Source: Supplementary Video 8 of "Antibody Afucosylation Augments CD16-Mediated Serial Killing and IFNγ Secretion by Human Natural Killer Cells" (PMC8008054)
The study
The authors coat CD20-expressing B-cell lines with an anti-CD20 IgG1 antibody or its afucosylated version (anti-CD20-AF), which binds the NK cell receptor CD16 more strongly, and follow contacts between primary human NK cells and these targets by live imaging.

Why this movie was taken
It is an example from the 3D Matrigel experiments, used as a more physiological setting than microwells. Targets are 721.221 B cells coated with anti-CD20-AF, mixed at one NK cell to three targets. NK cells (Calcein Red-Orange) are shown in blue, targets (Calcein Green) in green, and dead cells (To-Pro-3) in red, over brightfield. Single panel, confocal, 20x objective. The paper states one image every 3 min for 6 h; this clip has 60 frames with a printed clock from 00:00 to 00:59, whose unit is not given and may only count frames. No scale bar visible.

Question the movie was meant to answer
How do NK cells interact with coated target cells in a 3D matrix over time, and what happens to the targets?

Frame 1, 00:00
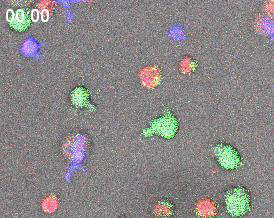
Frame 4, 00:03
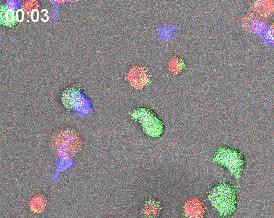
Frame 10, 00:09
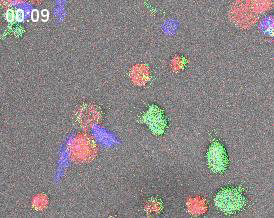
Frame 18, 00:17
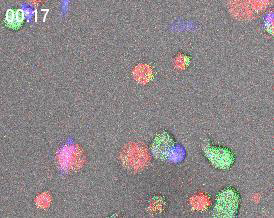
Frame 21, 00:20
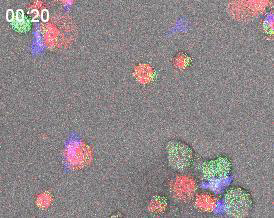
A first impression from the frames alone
One antibody-coated target appears to survive several NK encounters that would have killed its neighbours. Seen: at 00:01 the future serial killer is joined to this target by a thin tail, then leaves it to kill a different cell. NK signal lies next to it repeatedly (for example 00:06, 00:11, 00:16 and 00:20 to 00:21). From 00:41 to 00:48 an NK cell presses against it with a compact body, yet it stays calcein-bright without clear To-Pro-3. Four other targets lose calcein within about one to three clock units of visible contact. Inference: the target may carry less CD20 or antibody, repair perforin pores better, or be met by NK cells that are spent or do not form a lytic synapse. The notes treated these visits separately; together they suggest target-level resistance rather than one failed contact. Caveats are that the cell sits at the edge, may not be the same cell throughout, and contacts may be separated in depth.

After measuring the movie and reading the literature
One antibody-coated target outlasts its neighbours, fate unseen
One antibody-coated B cell at the edge of the picture stays alive beside killer cells while four neighbours fade within one to three frames of contact, but it leaves view with its fate unknown, and three cells in sister movies stayed bright under long contact and then died, so resistance is not shown.

What cannot be tested comes first: this clip does not show the target's fate after frame 49, the depth of contact, its antibody coating, or whether any NK cell fired at it. So a cause cannot be named.

What is seen: of five coated targets followed here, four fade within one to three frames of NK contact and one, at the upper left edge, does not. Its calcein stays bright from frame 1 to 49 and To-Pro stays absent. NK dye lies against it in nearly all of frames 3-22, is away in 23-40 and returns in 42-49. The last contact looks physical, because a nearly still target starts to move when the NK cell arrives.

"Several encounters" is too strong. The early period is one long adjacency in a crowded cluster cut by the frame edge. The NK cell beside it in frames 21-22 wanders below and comes back to the dead neighbour at 38 and to the target at 42, so the late visit is probably a return. At frame 50 the target is gone. Red signal leaves one spot as it appears at another, with no extra dead cell, so the dead neighbour moved and the target probably left view alive.

Is this resistance? In three sister Matrigel movies one target each, chosen by eye, stayed bright for about 12-13 frames or more beside an NK cell, and all three then died. If one clock unit is 3 min, as Fig 3B against Video 6 implies, the final visit here is about 24 min, near the paper's median time to kill of about 25-30 min. The text reports kills needing 12 min to almost 3 h, and 24% of NK cells kill no coated 221 target in microwells.

Against my reading: the early adjacency is about 60 min, longer than in the three sister targets and longer than most kills in Fig 3D, and the neighbours here died fast. Depth and the choice of clips for killing weaken both points without removing them.

I favour ordinary delay with a truncated record, about 75%. A weak or spent NK cell is next, about 12%; repeated CD16 stimulation lowers perforin release. Target resistance is about 6%. Non-killing NK contacts, variable lymphoma outcomes and survival of sublethal T-cell hits are published. The source paper does not mention this cell. The observation holds in part for one cell; the resistance reading is not supported.

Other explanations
1. NK-side weakness (non-killer, or CD16 shed/perforin spent), about 12% as main cause. For: the last NK cell had earlier been beside the dead neighbour; 24 +/- 1.5% of NK cells kill no coated 221 target (Fig 2L, microwells); repeated CD16 stimulation lowers perforin secretion (PMC6122987). Against: more than one NK cell seems to be near the target early; no granule or CD16 readout.
2. Target-level resistance (low antibody/CD20, pore repair), about 6%. For: calcein unchanged after two periods of adjacency; the paper says CD20 is only partly bound at coating. Against: fate unseen, visits not independent, 3 of 3 sister targets with the same look die, no readout of coating or pores.
3. No real contact (different depth), about 5% for f42-49, where the target moves with contact; quite possible for parts of f3-22.
4. Different targets replacing one another: about 2% as the whole explanation; unlikely for f15-49, possible in f1-14.
5. Bleaching or display artefact: rejected; the same measure detects killed cells.

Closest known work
Nearest: PMC8008054 (source, opened): same cells; reports slow kills and NK cells that kill nothing; does not follow a surviving target. PMC3945532 (opened, passages): NK contacts scored as killing or non-killing; only 2 kills from 205 contacts by resting NK cells on 293T; no antibody. PMC1828617 (opened, passages): human NK and 221 targets, most contacts kill; perforin falls after serial killing; not 3D. PMC5735063 (opened, passages): variable NK-lymphoma contact and outcome in droplets; multiple short contacts go with slower death. PMC6122987 (opened, passages): repeated CD16 stimulation lowers perforin, shedding aids detachment; NK-side. PMC8410835 (opened, passages): tumour cells survive and recover from single T-cell hits, with calcium reporters; T cells and solid tumours, B lymphoma dying yes/no. PMC10601508 (search opening only): ADCC-selected resistant cells lose NK conjugation. Left as new: only one afucosylated-antibody-coated cell in Matrigel with unknown fate.

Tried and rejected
Counting independent encounters: rejected, f3-22 is near-continuous and the f42 visitor traces back to f21-23. Death of the target at f50: not supported, one red cell moves and none is added; fate after f49 stays unknown. Automatic tracking in Video 7 lost the cell after f11 and its G85 dipped to 32 at f6 where NK dye overlaps, so that case rests on the view. In Video 9 the NK-gap tracker drifted to 4-7 px after f18, when the NK cell moves to other targets. Dead-cell centroid tracking under the clock text was noisy (area 24-500 px). The first submission gave 12-25 frames for sister delays; measured support is about 12-13 frames or more, so it is narrowed.

